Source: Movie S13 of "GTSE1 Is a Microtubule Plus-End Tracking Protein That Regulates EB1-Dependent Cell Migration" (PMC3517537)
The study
The authors examine how the human protein GTSE1 associates with microtubules and with the microtubule-binding protein EB1, whether this changes over the cell cycle, and what GTSE1 does in cell migration.

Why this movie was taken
It is the EB1 comparison for a matching experiment with purified GTSE1-GFP, testing the effect of the mitotic kinase CDK1. There are no cells: interphase Xenopus egg extract is flowed over GMPCPP-stabilised microtubule seeds attached in a chamber, with purified EB1-GFP and purified non-degradable cyclin B (cyclinBΔ90), added to stimulate CDK1. Cytochalasin D is in the extract. Imaging is by TIRF microscopy at 20°C, which shows fluorescence close to the coverslip. Single greyscale panel, 186 frames; the signal is taken to be EB1-GFP, and the microtubules are not shown in a separate channel. Frame interval and total duration are not stated and no clock is printed. Scale bar 10 µm.

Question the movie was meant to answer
Where is EB1-GFP, and how does its signal behave over time, in interphase extract after cyclinBΔ90 is added?

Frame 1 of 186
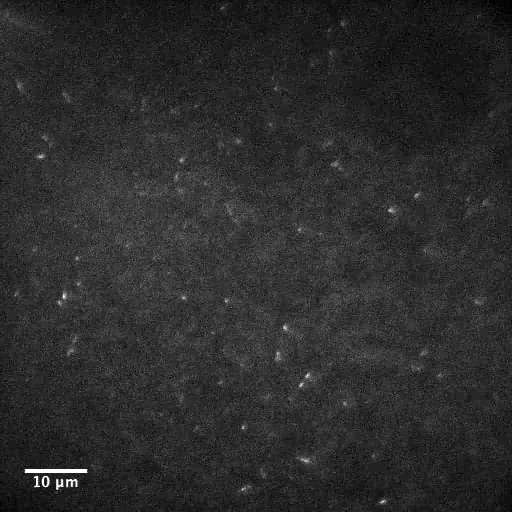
The system is a cell-free cytoplasm: interphase Xenopus egg extract supplies tubulin, GTP and microtubule regulators, and GMPCPP-stabilised seeds on the coverslip give tubulin a template to grow from. EB1 normally binds the cap of recently added tubulin, whose GTP is hydrolysed within seconds. Because each EB1 molecule exchanges rapidly, a comet travels with the growing end and disappears when growth stops, so EB1-GFP reports where microtubules are polymerising. Cytochalasin D keeps actin from assembling and dragging the extract about. Non-degradable cyclin B should activate CDK1 and push the extract toward a mitotic state that anaphase degradation cannot end; the comparison asks whether EB1, unlike or like GTSE1, changes its hold on growing ends.

At this point EB1-GFP is already concentrated in a few dozen sparse, micron-scale spots, some stretched into short streaks with varied orientations, over a diffuse haze that is probably unbound EB1-GFP in solution. This fits EB1 on individual growing tips, with little sign of binding along whole lattices. A single frame cannot show that the spots move, and some could be seeds or aggregates. Close pairs could be two ends of one microtubule or neighbouring tips. How far CDK1 has been activated is also unknown.

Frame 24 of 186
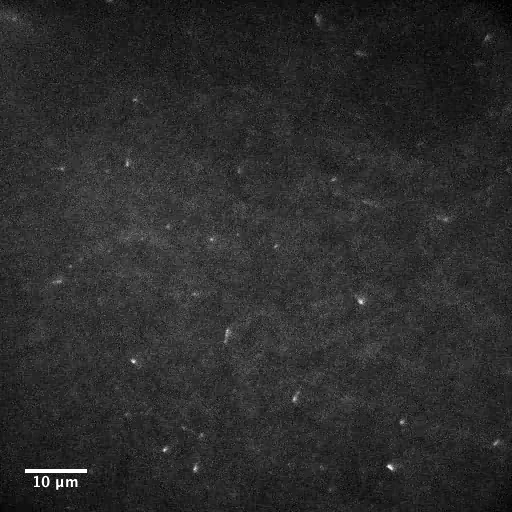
EB1-GFP is marking a population of ends that grows, moves and turns over. None of the bright spots from the start still sits at the same place, which argues against immobile aggregates or EB1 coating the surface-bound seeds, possibilities the first note left open. Several spots now have a bright head and a fading tail about a micron long, pointing various ways. That is what EB1 should produce on individual growing ends, where it binds the fresh tubulin cap and is lost behind it as the lattice matures.

The comets that can be followed advance about 0.4 to 0.7 µm per frame, some for 5 to 8 µm, so tubulin addition is sustained. Other spots appear abruptly, probably because tips swing into the evanescent field.

The main change is in number: distinct spots fall from about 45 in the first frames to about 25 by frame 20 and stay near that. The haze is steady and the brightest comets are as bright as before, so mostly faint spots were lost and neither bleaching nor a general release of EB1 explains it. Fewer growing ends near the glass could, as could a small focus change. How active CDK1 is remains unmeasured.

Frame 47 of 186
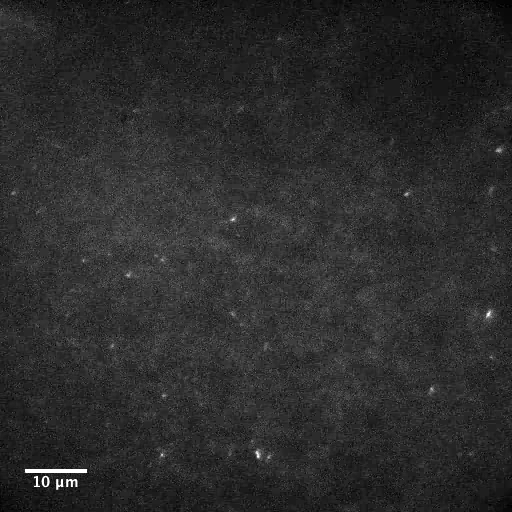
At least one microtubule polymerises persistently and then appears to stall. Its EB1-GFP comet, in the lower part of the chamber, can be followed from about frame 32 to 43. It advances roughly 8 µm with its bright head leading and its tail trailing, as expected if EB1 keeps rebinding newly added tubulin. From frame 43 the spot stays within about 1 µm of the same place through frame 47, and its EB1 signal falls by about half. Growth has therefore probably slowed sharply and the cap shrunk, although a tip tilting steeply away from the glass could look similar. A second comet behind it follows a similar path more slowly, perhaps along the same bundle. Another near the edge heads in a different direction, which argues against bulk flow carrying them all.

Bright comets are fewer now than at frame 28, although their number has risen and fallen in between. Those remaining are still compact, so EB1 clearly still binds growing ends. Fewer growing tips near the glass could explain the decline; the haze has not faded, so photobleaching is unlikely. A CDK1 effect cannot be inferred.

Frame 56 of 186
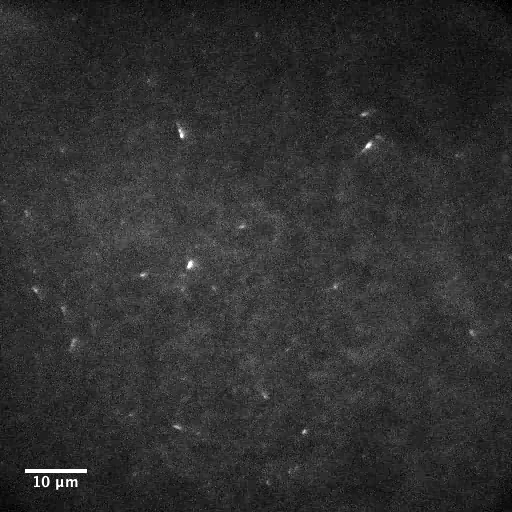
Microtubules are still polymerising, and EB1-GFP stays with the same ends over many frames. A comet that appears at full brightness at frame 49 advances about 3.5 to 4 µm by frame 56, head leading and a tail 2 µm or more behind it, as expected when EB1 leaves maturing lattice. A dimmer comet near the centre moves only about 2 µm between frames 47 and 56. Their different headings again argue against bulk flow. The speed difference could reflect tip-to-tip variation in tubulin addition, or a tilted microtubule whose growth is foreshortened.

The faster comet dims strongly at frame 55, then is bright again one frame later on the same line. It probably dipped away from the glass, so dimming alone does not show that growth stopped. The same holds near the lower edge, where a bright close pair at frame 47 becomes one comet. That end keeps growing toward the edge, almost 5 µm by frame 56, while its EB1 signal falls to about a third.

Other bright comets appear, so numbers have recovered since frame 47 and that dip was not a lasting loss of EB1 from tips. CDK1 activity remains unmeasured.

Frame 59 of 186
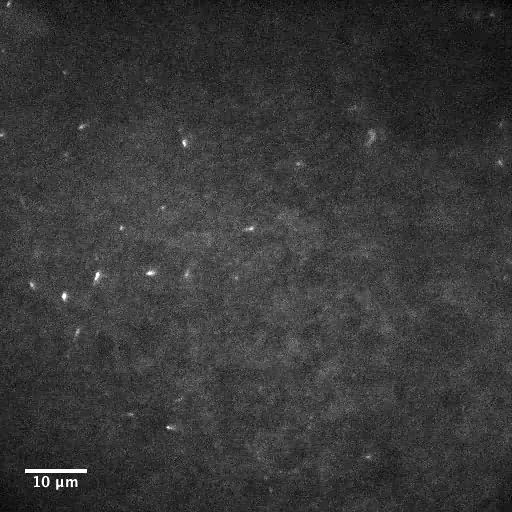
EB1-GFP is tracking several microtubule ends polymerising at once, and most comets here can be followed frame to frame. Seven or so advance about 1 to 2 µm in three frames, with any tail visible behind the head. Comets toward the left edge head upward, a brighter one above centre heads downward, and two near the centre run rightward. Such mixed headings in one small region fit separate growing tips better than drifting extract. The central dim comet, probably the slow one noted earlier, now keeps pace with its neighbours, so its slowness was probably temporary or due to foreshortening.

Signal on individual tips changes faster than the ends advance. One rightward comet brightens sharply within a frame, while another near the bottom dims and then returns farther along its path. Movement of tips in the evanescent field probably explains this. The brightest upper comet ends as a dim, broad patch, from lifting off the glass or loss of its cap. EB1 still shows no general release from ends.

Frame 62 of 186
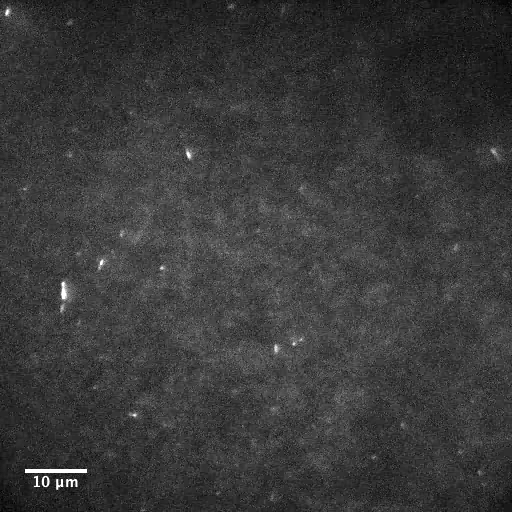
EB1-GFP is still tracking growing ends, and near the left side two of them now polymerise away from each other. One compact EB1 spot at frame 59 lengthens, then resolves by frame 61 into two, which move apart along one line, each about 2 µm from the start by frame 62. Since neighbouring comets cover a similar distance, this fits two tips adding tubulin in opposite directions better than one comet stretching. An ascending tip had been approaching this place along the same line since about frame 48, so the upper one is probably that end passing through, and only the lower one is new. A shared nucleation site or the two ends of one microtubule remain possible, because the ascending tip was dim just before the bright spot appeared. A third bright patch between them at frame 62 could be another tip.

The upward comet beside them, the downward one above centre and one rightward comet each advance about 2 µm. The other rightward comet advances only about 1 µm and dims almost to background, while a new comet emerges below centre. Tips therefore turn over individually, and EB1 shows no general release.

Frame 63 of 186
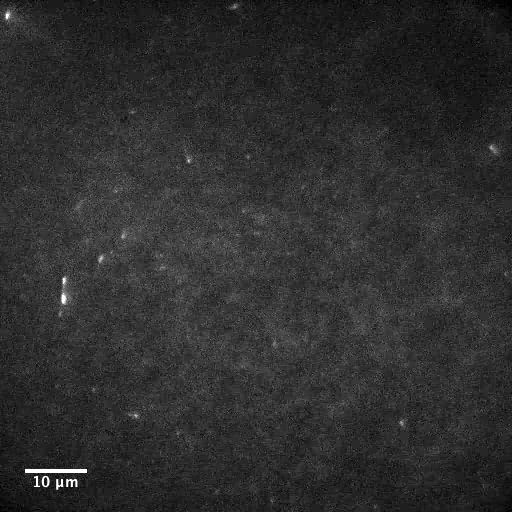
The third bright patch on the left-hand track now looks like a separate growing tip. In frame 62 it merged with the upper EB1 spot; here it stands clear of it by about 3 µm and has moved almost 1 µm downward, in step with the dimmer tip ahead, while the upper tip edges the other way. Two ends polymerising in the same direction, one trailing the other by about 2.5 µm, cannot both be the leading end of one microtubule. At least two microtubules therefore probably share this track, perhaps as a bundle or from a common nucleation site.

The downward comet above centre advances less than 1 µm and is dimmer. Below centre, the recently emerged comet fades sharply and its two close neighbours vanish within the same frame. That loss is not local: the haze drops by about a fifth over the whole field in this one frame, and about 40% of the distinct spots elsewhere disappear with it. A change in illumination or focus therefore explains it better than catastrophes or local lifting. EB1 stays bright on the left-hand tips, so there is no general release.

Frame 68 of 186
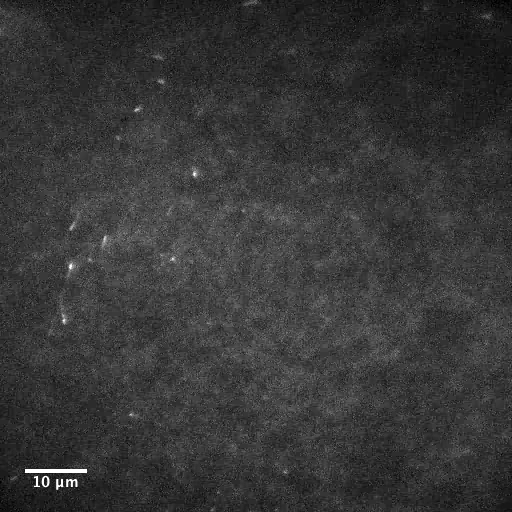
Antiparallel growth is now clear on the left-hand track: the two brightest EB1-marked tips diverge at every frame, from about 3 to 9 µm apart. The lower tip gains roughly 3.5 to 4 µm and the upper about 2.5 µm, each on a nearly straight course, as persistent tubulin addition would produce. The faint tip ahead of the lower one bends away to the side, so it lies on another microtubule. In extracts EB1 comets mark mainly plus ends, so oppositely oriented microtubules are more likely than two ends of one. The lower tip dims by about a third at frame 67 yet does not slow. Most other tips dim in the same frame while the haze brightens, so a focus or illumination change explains it better than loss of its cap. A comet farther up heads down toward the ascending tip, so growth directions stay mixed.

The downward comet above centre is lost at frame 65, is barely visible at 66 and 67, and is bright by frame 68 ahead on its course, so it is probably the same end. Near the top, three comets move rightward from frame 64, two by about 1.7 µm and one by under 1 µm; two of them were already faintly present before. EB1 remains concentrated at growing ends.

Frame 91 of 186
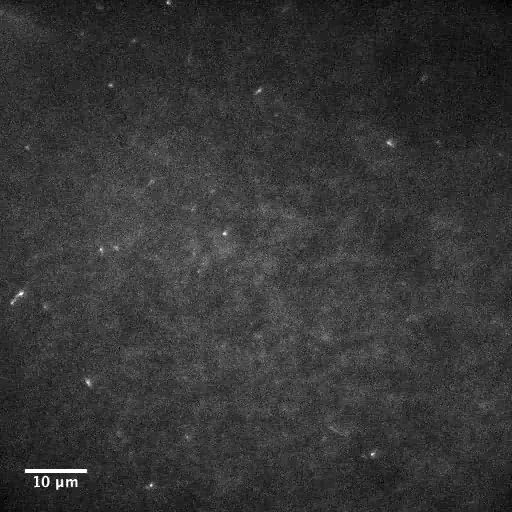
EB1 keeps tracking growing ends as the set of ends near the glass turns over. The antiparallel pair on the left-hand track continues first: each tip gains about 2 µm by frame 72, and the ascending one about 2 µm more by frame 76. Such steady movement indicates sustained tubulin addition. The lower tip is lost by frame 76 and the upper by frame 79, through catastrophe or departure from the evanescent field.

Bright comets then appear in the right half at frame 79, but most are gone by frame 83. One near the centre is not lost: its EB1 fades almost to background around frames 82 to 84 while it keeps moving, brightens again at frame 85, and is about 5 µm ahead of its frame 79 position by frame 87. Growth therefore continued through the dimming, as for a tip dipping away from the glass. Near the left edge another comet advances about 5 µm from frame 83 to 91, crossing a second tip that grows the other way.

About fifteen distinct spots remain scattered at frame 91, many compact. EB1 shows no lasting release from tips or spread along lattices, though this does not measure CDK1 activity.

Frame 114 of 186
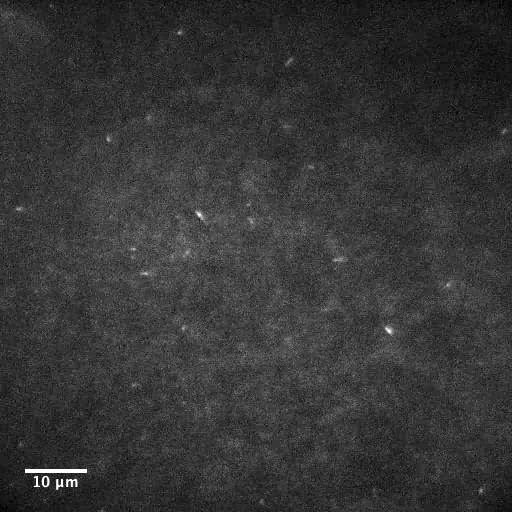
Several microtubules show sustained polymerisation, and EB1-GFP now gives one of the movie's clearest unbroken tracks. A tip right of centre grows leftward from frame 92 to 114, advancing about 11 µm at a nearly constant 0.5 µm per frame, usually with its bright head leading a short tail. It dims by frame 114, but has not stopped. A lower tip also grows leftward, covering nearly 6 µm from frame 95 to 106, while another heads down and right about 4 µm from frame 106 to 114. Near the left side, one descends about 5 µm from frame 91 to 99.

These different headings but similar speeds suggest that the ends share one tubulin supply and growth environment. EB1's brightness varies much more than advance, as vertical tip movement in the evanescent field would produce. The number of visible tips fluctuates, but EB1 remains compact at growing ends, with no sustained loss or spread along lattices. CDK1 activity remains unmeasured.

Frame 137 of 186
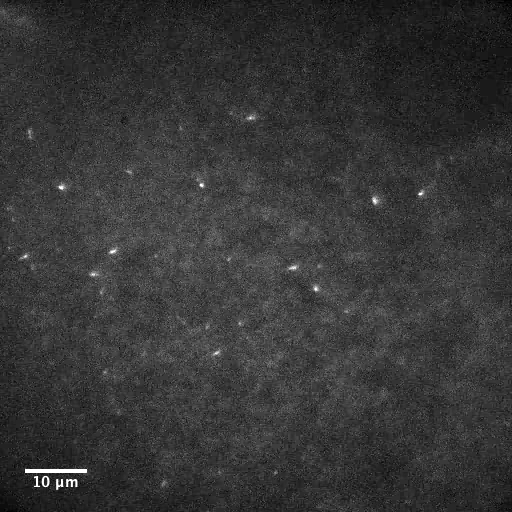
EB1-GFP keeps tracking persistently polymerising ends, and the best followed runs cross one another's paths. Left of centre, a tip grows leftward about 8.5 µm from frame 118 to 137, while another descends about 6 µm from frame 122 to 133. The leftward tip crosses the other's track near frame 133 and continues straight without slowing, so these microtubules probably pass over one another.

A third tip heads down and right and blinks along one line. It is bright at frame 122, missing at 123 and 124, bright with a tail again at 129, missing from 131 to 133, and back farther along from 134 to 137. If it is one end, it covers about 12 µm from frame 118. Because each reappearance lies where steady growth would have carried it, it probably dips from the glass rather than undergoing catastrophe and rescue. It grows at about 0.65 µm per frame, against 0.45 for the leftward tip, so rates vary between tips, although tilt could contribute.

Bright comets are sparse at frame 125 but about a dozen at 137, mostly compact. EB1 still shows no lasting loss from tips.

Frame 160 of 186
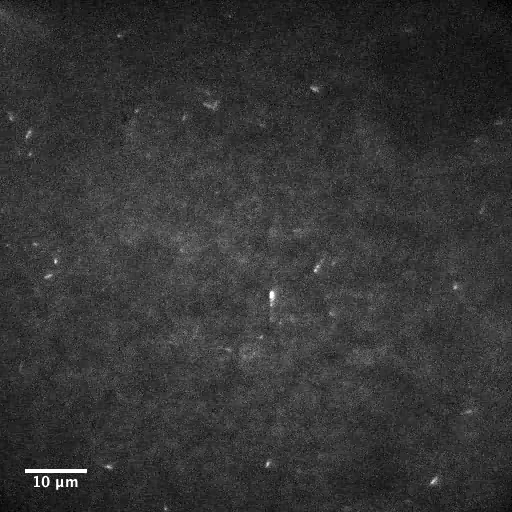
EB1-GFP still follows persistent polymerisation. A tip right of centre grows leftward almost 8 µm from frame 141 to 156, bright head leading. It covers about 0.5 µm per frame, matching the leftward runs before frame 137, so growth near the glass shows no obvious slowing. By frame 156 it is a dim streak, though it has kept advancing, so its microtubule may be tilting away or its cap shrinking. A second tip advances left about 2 µm from frame 152 to 156 at a similar rate.

An upward-growing tip enters near the centre at frame 157 and is bright from frame 158. By frame 160 it has gained about 2 µm and trails a faint tail of about 4 µm, longer than most. At frame 157 it and the dim leftward tip are both visible, about 2.5 µm apart, so it is not that tip turning. It also lies ahead of where that microtubule had grown, so a branch from it is unlikely; a separate microtubule crossing the path fits best.

Bright comets are fewer than at frame 137, but dimmer tips remain scattered, and earlier dips recovered. General EB1 release is not evident.

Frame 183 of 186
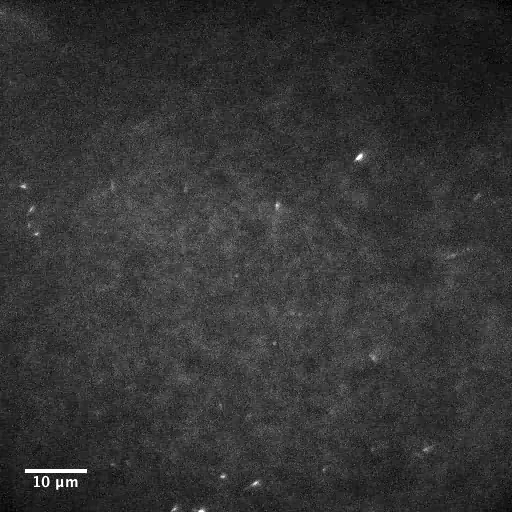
EB1-GFP remains on polymerising ends this close to the movie's last frame. The upward tip near the centre gains almost 5 µm from frame 160 to 167, its EB1 fading steadily, then is lost. Faint spots at frames 179 and 180 and a compact tip with a faint trailing tail at frame 183 lie on nearly the same line, where growth at about 0.65 µm per frame would put it. It may be the same end returning to the glass, though the long gap allows a different microtubule.

Other tips grow at similar rates: one at left climbs about 4 µm from frame 168 to 175, and one higher up about 4 µm from frame 171 to 179. In the upper right, however, a single EB1-marked end behaves differently. It is present in every frame from 167, moves less than 1 µm by frame 180 where a normally growing tip would have covered over 6 µm, and dims around frames 172 to 176. It then brightens and picks up to about 0.35 µm per frame by 183. A slow or paused end resuming growth fits this better than successive tips passing through.

Bright comets dip around frame 168 and recover, so cyclin B addition causes no evident lasting EB1 release here; CDK1 activity remains unmeasured.

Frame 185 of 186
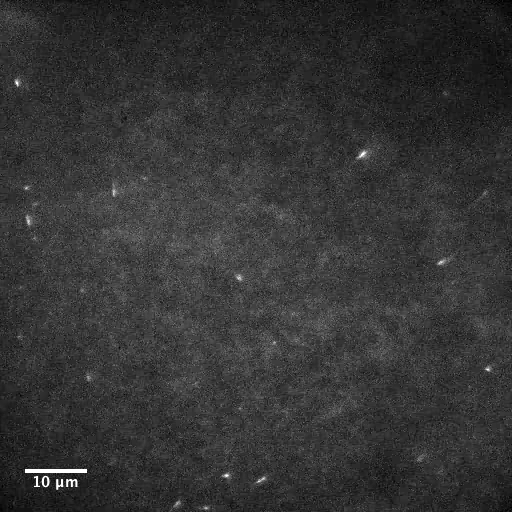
EB1-GFP remains concentrated on individual polymerising ends as the movie closes. Near the lower edge, four tips each advance about 0.5 to 1.5 µm in two frames, mostly rightward or obliquely upward. Two on the right grow down and left by 1.5 to 2 µm, while one at left descends about 1 µm, so headings and apparent rates stay mixed. The bright upper-right tip gains about 0.7 µm with its tail behind it, continuing the renewed growth that followed its long slow phase. EB1 brightened on it as it sped up, as expected if a larger cap of fresh tubulin forms on a faster-growing end, though movement toward the glass could add to this.

The upward central tip disappears after frame 183, so its suggested link to the earlier run cannot be tested. Other tips brighten abruptly, probably as they enter the evanescent field. One small dim spot recurs without moving and could be a seed or aggregate.

Overall, EB1 shows no lasting loss from growing ends after cyclin B addition, but without a CDK1 readout this cannot establish that EB1 is insensitive to CDK1.

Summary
Extract tubulin polymerises onto microtubule ends, and EB1-GFP concentrates on the newly added, GTP-like lattice there. EB1 is lost as that lattice matures, so each growing tip carries a compact comet with a fading tail. Most ends are probably plus ends. With no clock, frames are the only times.

At frame 1, EB1 marks about 40 spots, and by frame 24 none of the bright ones remains in place. Distinct spots fall to about 25 by frame 20, mostly by loss of faint ones, and then hold at roughly 20 to 25. From frames 32 to 43 one comet advances about 8 µm, then nearly stops as its EB1 fades. Between frames 61 and 72, two tips on the left-hand track grow apart. Longer runs follow: 11 µm (frames 92–114), 8.5 µm (118–137) and almost 8 µm (141–156), mostly near 0.5 µm per frame. Headings stay mixed, which argues against bulk flow.

Bright tips thin around frames 47, 83, 125 and 168 but recover each time. Many tips dim without slowing, probably because they lift from the glass; between frames 59 and 68 the whole field also changes brightness. EB1 still tracks growing ends at frame 185, the last frame with an image.

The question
EB1-GFP sits on individual growing microtubule ends and travels with them, with a diffuse haze that is probably unbound protein. After the early fall in number it shows no lasting loss from tips, comets keep their brightness, and it does not spread along lattices. Frames 56, 68, 137 and 185 show compact comets, and the tracks at frames 92–114 and 141–156 show sustained tracking. The companion movie of GTSE1-GFP after the same addition (Movie S12) looks opposite: about 85% of its bright spots are still in place 20 frames later, against about 3% of EB1 spots here.

The movie answers clearly where EB1 is and how it behaves. It answers the effect of cyclin B only partly: no frames before addition are identified, CDK1 activity is not measured, and tip movement in the evanescent field dominates brightness. The early fall could be fewer ends near the glass or a focus change. Persistent tracking is consistent with CDK1 leaving EB1 on tips, but cannot prove insensitivity or exclude a modest change.

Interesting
First, oppositely directed tips share the left-hand track, with a third tip trailing one of them (frames 61–72). An ascending tip had approached along that line from frame 48, so antiparallel microtubules in a bundle are the likelier reading, but a shared nucleation site is possible. I am fairly confident of the divergence, but not of its cause. Labelled tubulin and polarity-marked seeds would separate these.

Second, the best followed tips mostly grow at 0.4–0.7 µm per frame, with no clear change between early and late frames. In other extract work, polymerisation dynamics favour elongation more in interphase than in mitosis (PMC5207775), and that balance depends on catastrophe as well as growth rate, so steady growth does not show whether CDK1 is active. Confidence is moderate, since only bright tips could be followed. A histone H1 kinase assay, a known frame interval and catastrophe counts on labelled microtubules would test this.

Third, one upper-right end creeps less than 1 µm from frame 167 to 180, then brightens and speeds up. A fast comet appeared abruptly within about 1 µm of the same place at frame 49, so both may start from one seed. Purified EB1 tracks both growing plus and growing minus ends (PMC2761489), so a slow end could also be a minus end. The slow phase is well supported, the shared seed much less so. Labelled seeds and tubulin would distinguish a pause, a minus end or chance.

